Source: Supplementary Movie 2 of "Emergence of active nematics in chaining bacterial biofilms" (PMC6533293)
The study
The authors grow Bacillus subtilis biofilms on agar, starting from single bacteria, and combine time-lapse fluorescence microscopy, electron microscopy and computer simulations to study how mechanical forces relate to the arrangement of cells in the growing colony.

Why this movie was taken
It is part of the basic description of biofilm growth in the chaining strain BAK47 (laboratory strain 168), whose divided cells stay attached end to end. The cells carry GFP (Pveg-sfGFP), so the grey-level signal marks the bacteria. The colony grows on a 1.5% agar surface at 21 °C without a cover glass. It is a single panel from a fluorescence stereomicroscope. The methods give 15 min between images and a typical run of 1 day; whether every image is kept in this movie is not stated. Light exposure was adjusted to colony size, so brightness may not be comparable between frames. No clock or scale bar is visible in the first and last frames, and the start time is not given.

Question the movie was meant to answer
How do the overall shape, the edge and the internal arrangement of the colony change as it grows?

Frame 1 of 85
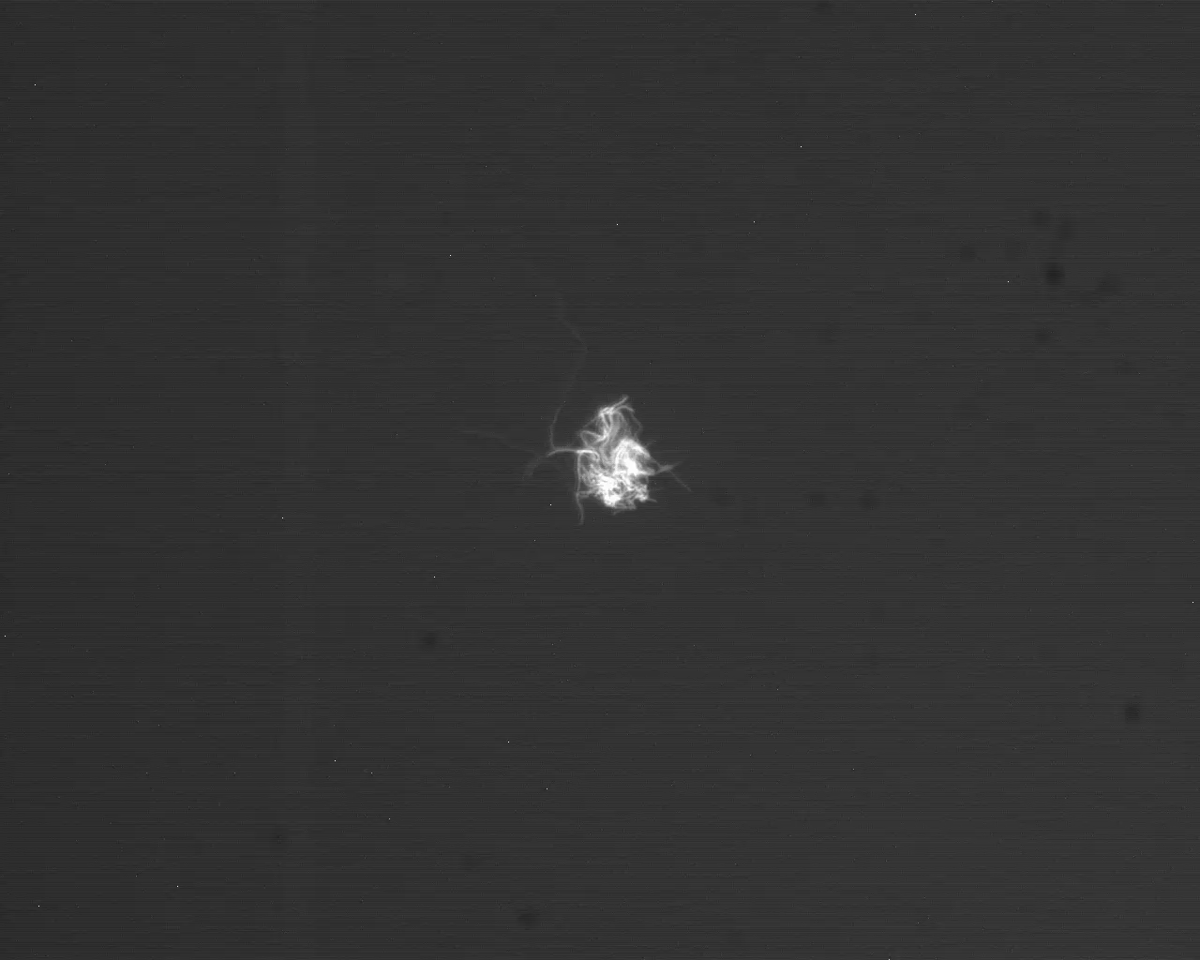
This Bacillus subtilis colony is built from chains: each rod elongates along its axis and divides, but the daughters stay joined end to end. In other work, separation depends on autolysins that cut the wall between sister cells; when they are scarce, division lengthens a filament instead of releasing cells. Because every cell along a chain elongates, the middle must push its neighbours outward against drag from, and adhesion to, the agar. A long, thin chain under such compression should buckle and fold back on itself rather than simply lengthen. Pveg is a broadly active promoter, so sfGFP here mainly reports where bacteria are and how thickly they lie. The experiment asks how growth forces, bending and crowding shape the colony's edge and interior.

The colony is already well past the single-cell stage. Its chains form a compact, irregular tangle of loops and folded bundles, consistent with repeated buckling, although folding itself cannot be seen in one frame. The brightest core probably contains chains packed closely or lying over one another. The edge is not yet a continuous front: loose strands project from it, and faint ones, probably single chains or thin bundles, run far across bare agar, one extending roughly a colony's width beyond the tangle.

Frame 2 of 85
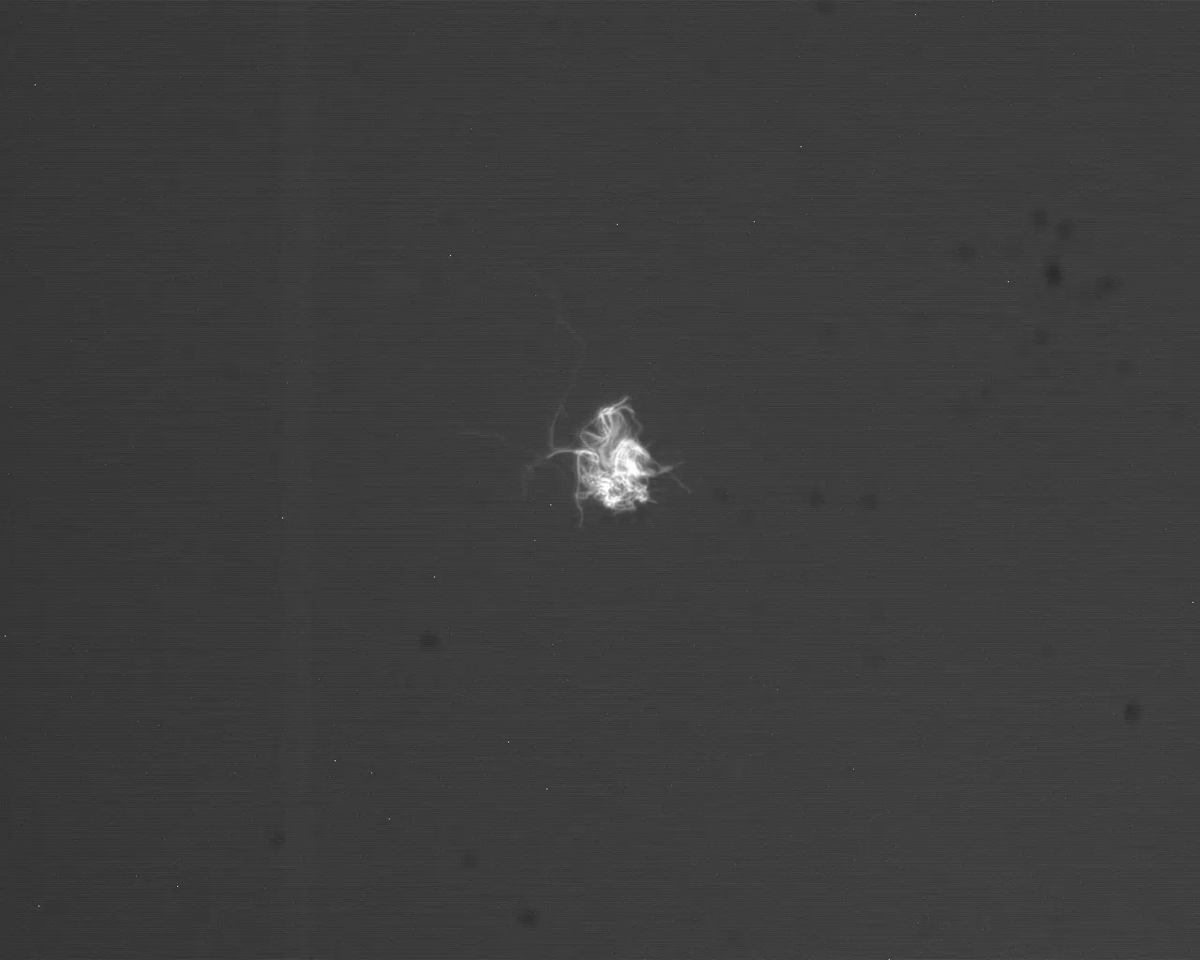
The colony barely remodels over this interval: its folded bundles keep nearly the same bends and its dense core the same outline. If neighbouring frames are 15 min apart, that is probably only a fraction of a cell cycle at 21 °C, so each cell would elongate only slightly. Chains in the tangle are also braced against one another and held to the agar, so a small gain in length need not move a whole bundle.

The clearest change is among the faint outlying strands. The short branch curving away beside the longest strand now reaches farther from the colony, and its neighbour has a slightly different course. A free end meets little resistance from other chains, so it could advance or swing as its cells elongate; sliding in the thin liquid film on the agar could do the same. The long strand's apparent reach is uncertain, because its tip is near the detection limit and the exposure has changed.

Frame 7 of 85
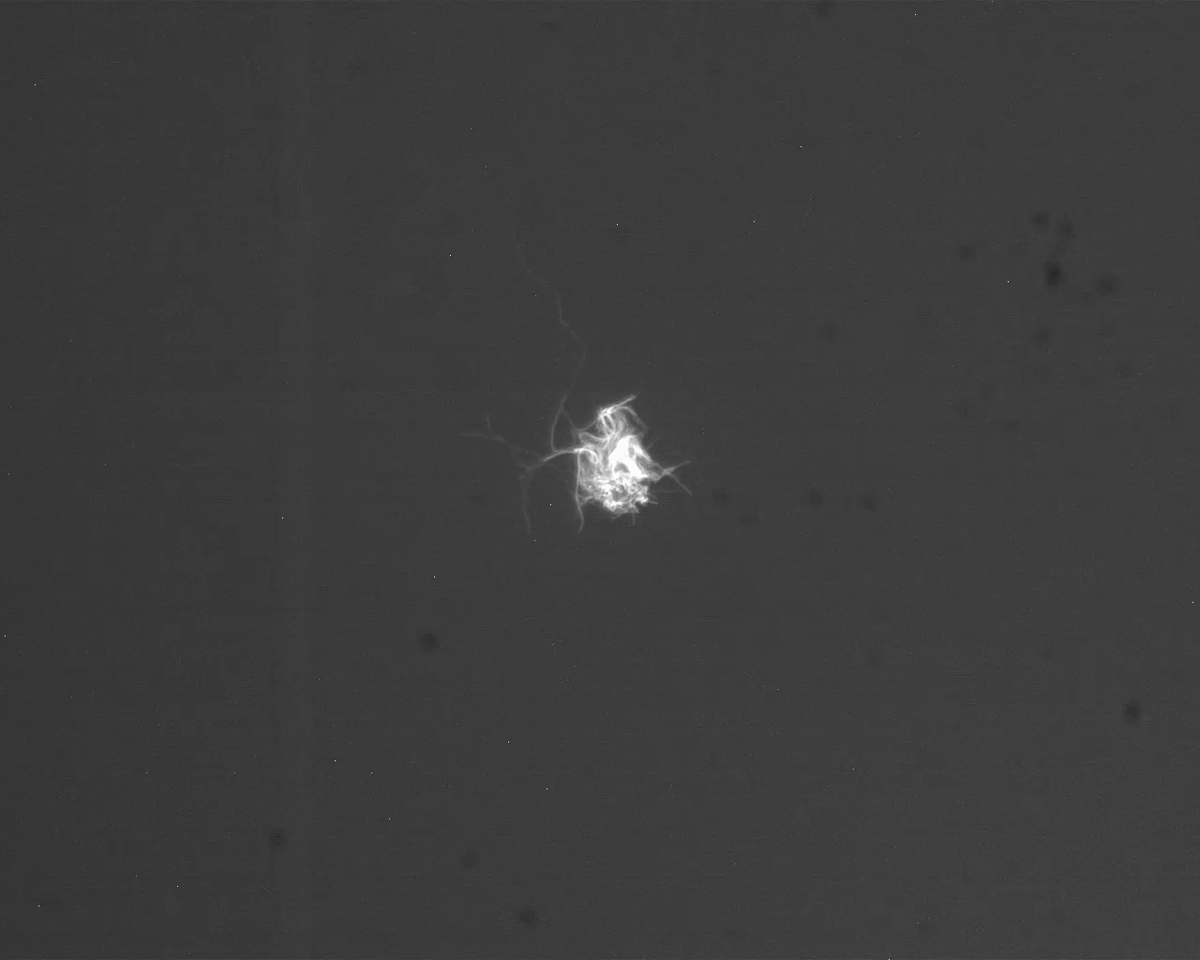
The chains are gaining length, and the colony takes up most of it by packing its folds tighter rather than by spreading. Bundles inside the tangle keep recognisable bends while the gaps between them narrow and the bright core broadens. That fits elongating chains braced by neighbours and agar, which would fold into remaining spaces or ride over one another, although altered exposure could exaggerate the filling. The tangle's margin moves out only slightly.

The outliers change more: the strand curving down beside the colony gradually reaches farther, and a small side spur is now visible on the faint strand beyond it. The long strand can be traced farther, but its dim tip still makes true extension uncertain. Its main bends stay nearly in place, suggesting that adhesion or drag holds much of its length. If cells elongate all along such a held chain, compression should build up locally and sharpen its kinks, so the spur could be a small buckled loop or simply a branching bundle.

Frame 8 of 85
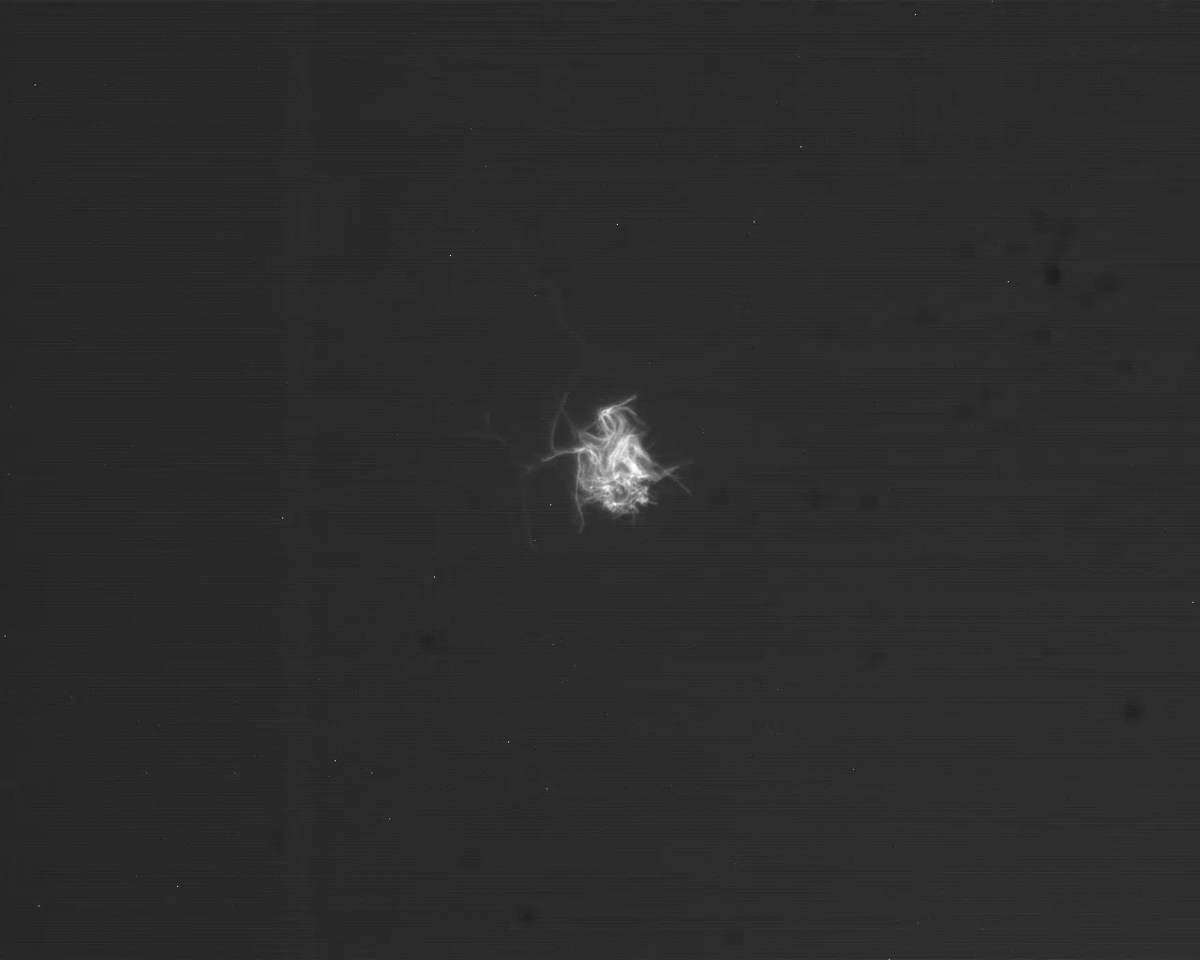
The free strand curving down beside the colony keeps advancing: its tip reaches farther even though this frame is dimmer, so the gain is not an exposure effect. It lengthens by roughly a fifth beyond its branch point. If the frames are 15 min apart, that is probably more than its own cells could add at 21 °C, so elongating cells nearer the colony may also be feeding chain into it. Sliding of the strand is another possibility.

The tangle itself hardly rearranges, and its margin and main bends stay put. With less glare, the core resolves into curved, side-by-side bundles with darker gaps, so chains there are still folded and locally aligned rather than merged into a solid mass. The broadening and filling of the core I described earlier was therefore probably at least partly overexposure. The side spur persists in place, while the long strand's fading is most likely the lower exposure, not retraction.

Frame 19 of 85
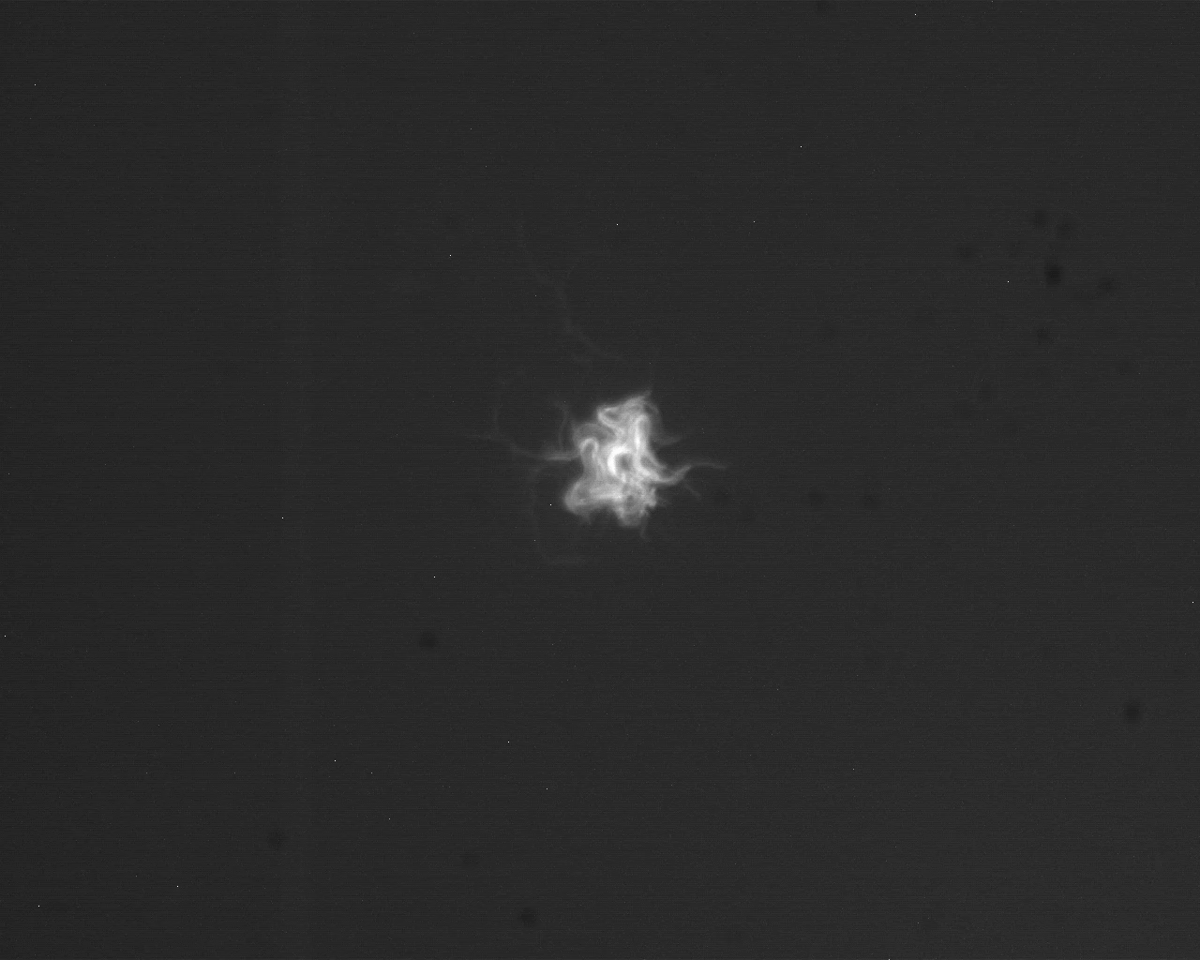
The tangle now spreads as well as folds: its elongating chains push a new rounded lobe outward on the lower flank, on the side facing the downward-curving strand. A loose strand and open gaps occupied that flank before. The lobe fills in gradually, its margin a curved bundle rather than free tips, as expected if compressed chains bow sideways into bare agar. Inside, folds rearrange into broader loops, including a conspicuous hairpin around a darker centre. Bundled neighbours probably bend together, although the softer image, from defocus or piled-up chains, also hides fine strands.

The outliers lengthen and bend too. The strand opposite the long-strand side reaches farther, while the downward one turns its tip sharply beneath the colony, perhaps deflected by drag or adhesion. The side spur has grown into a long open arc, which now favours a branch over the small buckled loop I suggested. The upright strand beside the tangle crumples toward it, and the long strand's connection to the colony is no longer traceable, through breakage, displacement or dimness.

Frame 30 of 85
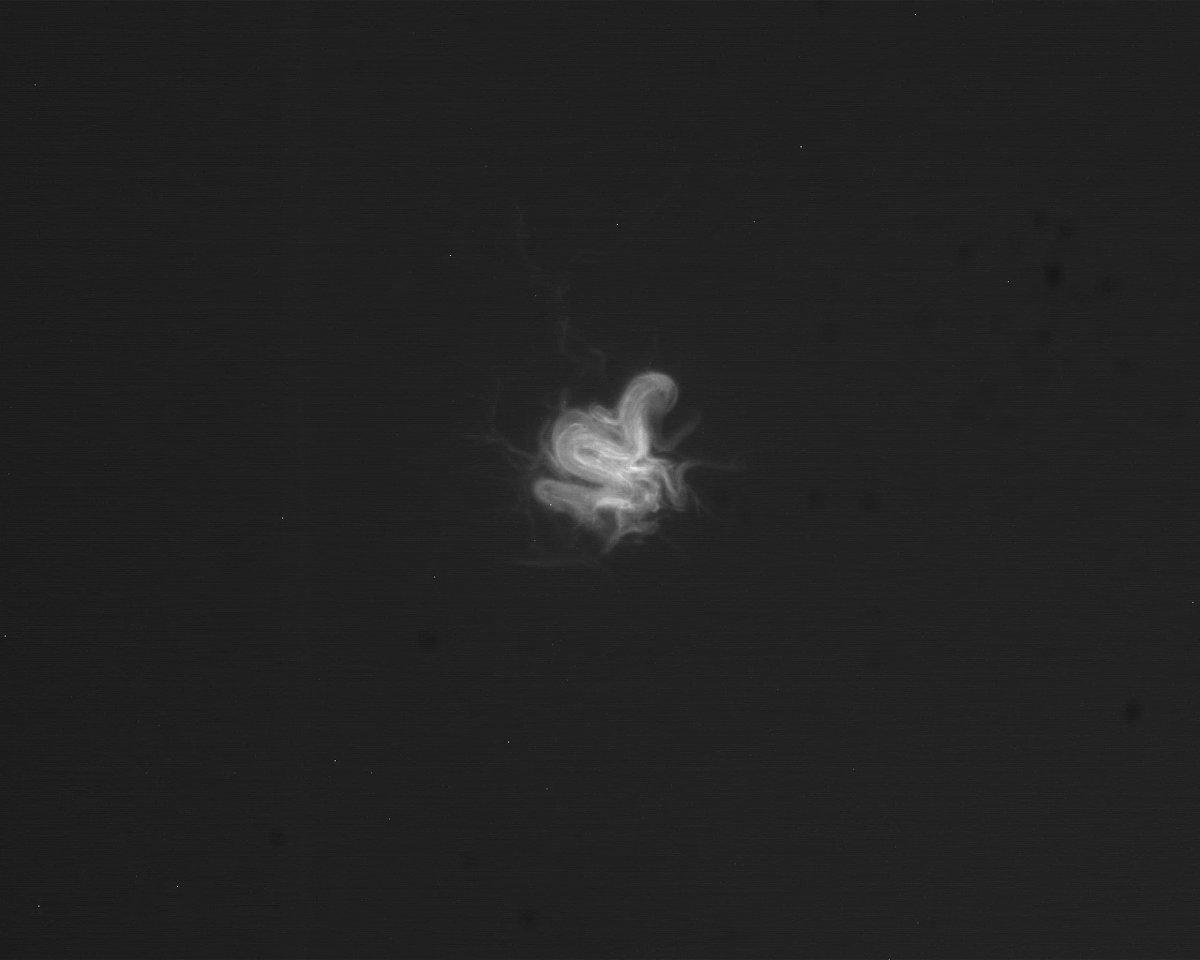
The colony now grows mainly by driving whole bundles outward as folded loops. Its upper flank first rounds into a blunt lobe, which lengthens steadily into a finger and finally hooks over at the tip, while the lower lobe also advances into bare agar. Chains appear to turn back at these rounded fronts rather than end there, so elongation in both arms probably feeds each advancing bend. The hook could be a second buckle under drag, or unequal growth across the bundle.

Inside, the hairpin's open centre closes to a narrow slit as parallel chains accumulate around it, making a broad oval fold. Neighbouring chains thus bend together, probably held by contact and the surface liquid, and the broader bundles curve more widely, as expected of stiffer structures.

The thinner bundle on the opposite flank instead crumples into tight folds near its base. The distant long strand grows jagged along a largely unchanged course, which supports local buckling of a held chain. The strand beneath the colony extends its horizontal stretch.

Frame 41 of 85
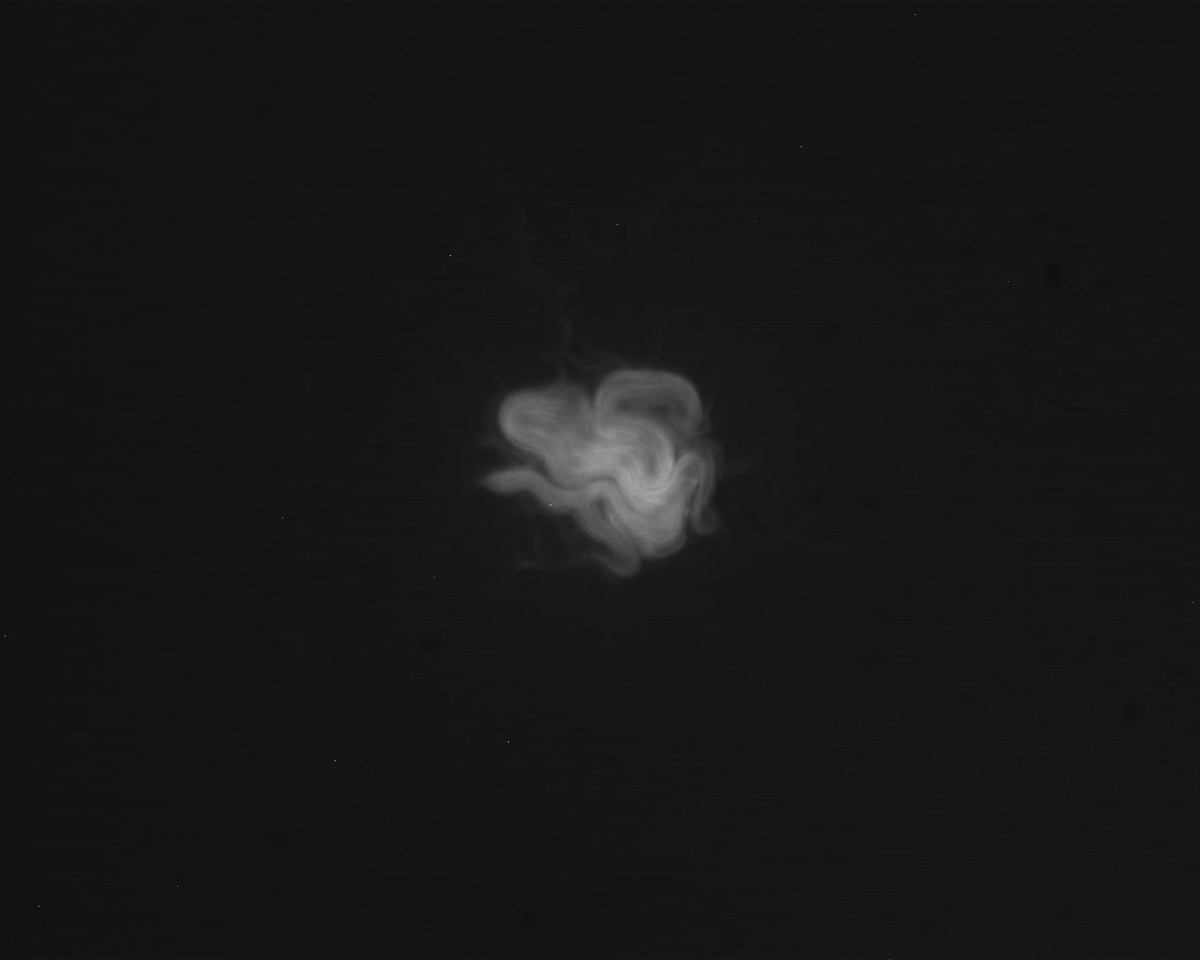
The colony now fits its added length by bending thick bundles in larger, smoother curves, roughly doubling its covered area. The hooked finger has stopped advancing away from the colony: its top stays put while it arches sideways and bends back until its outer arm meets the flank, enclosing a dimmer pocket. This supports a second buckle, with drag or adhesion probably restraining the front while cells behind keep elongating. The oval fold instead lengthens into a broad lobe over bare agar, and the lower lobe becomes a wavy, tapered bundle.

At the finger's base, bundles wind into a tight S-shaped bend, so the compression is evidently shared by many aligned chains. The crumpled folds on the opposite flank merge into a rounded mass, edged by a narrow hairpin pressed close to it. Beneath, another strand swells into a small loop. The margin advances faster late in the interval, as expected when more cells contribute growth. It overtakes nearby outliers, though lower exposure also hides the faint ones.

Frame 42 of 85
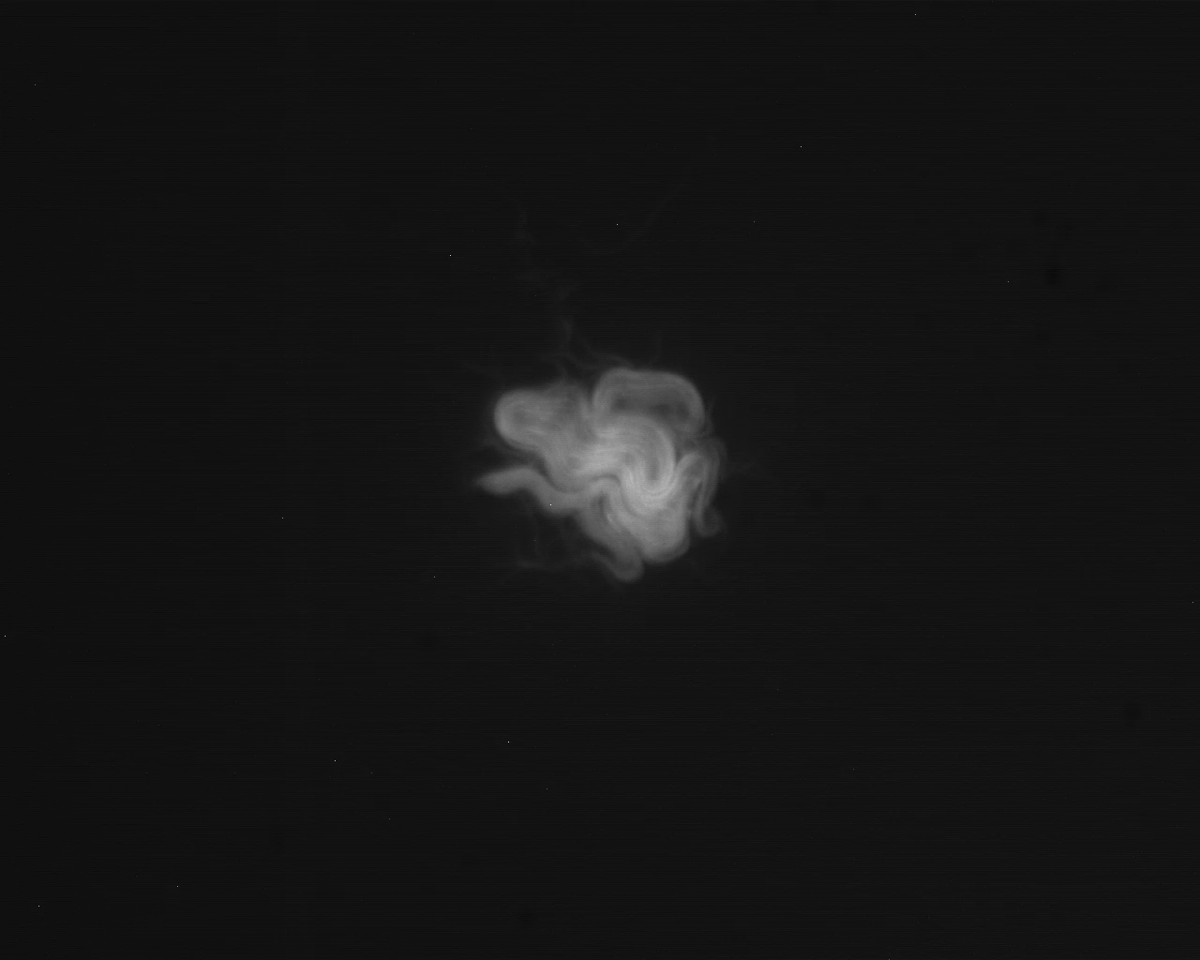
The whole colony expands slightly while keeping its folds, as expected if cells elongate throughout rather than only at one growing tip. The broad lobe, the tapered bundle below it, the lowest loop and the narrow hairpin on the opposite flank all edge outward together, widening the colony by roughly 3%. If the frames are 15 min apart, that is compatible with slow growth at 21 °C, with push from many interior cells adding up at the margin.

The arched finger barely gains height, but its shoulder nearest the broad lobe sharpens and its outer flank bulges slightly. Its front is therefore probably still held by drag or adhesion, with new length going into the curve. The S-shaped bend keeps its form, so tightly aligned chains probably move there as one unit.

Distant strands, including a faint arc, are somewhat clearer again, so their earlier fading was at least partly an imaging effect, not loss of the chains.

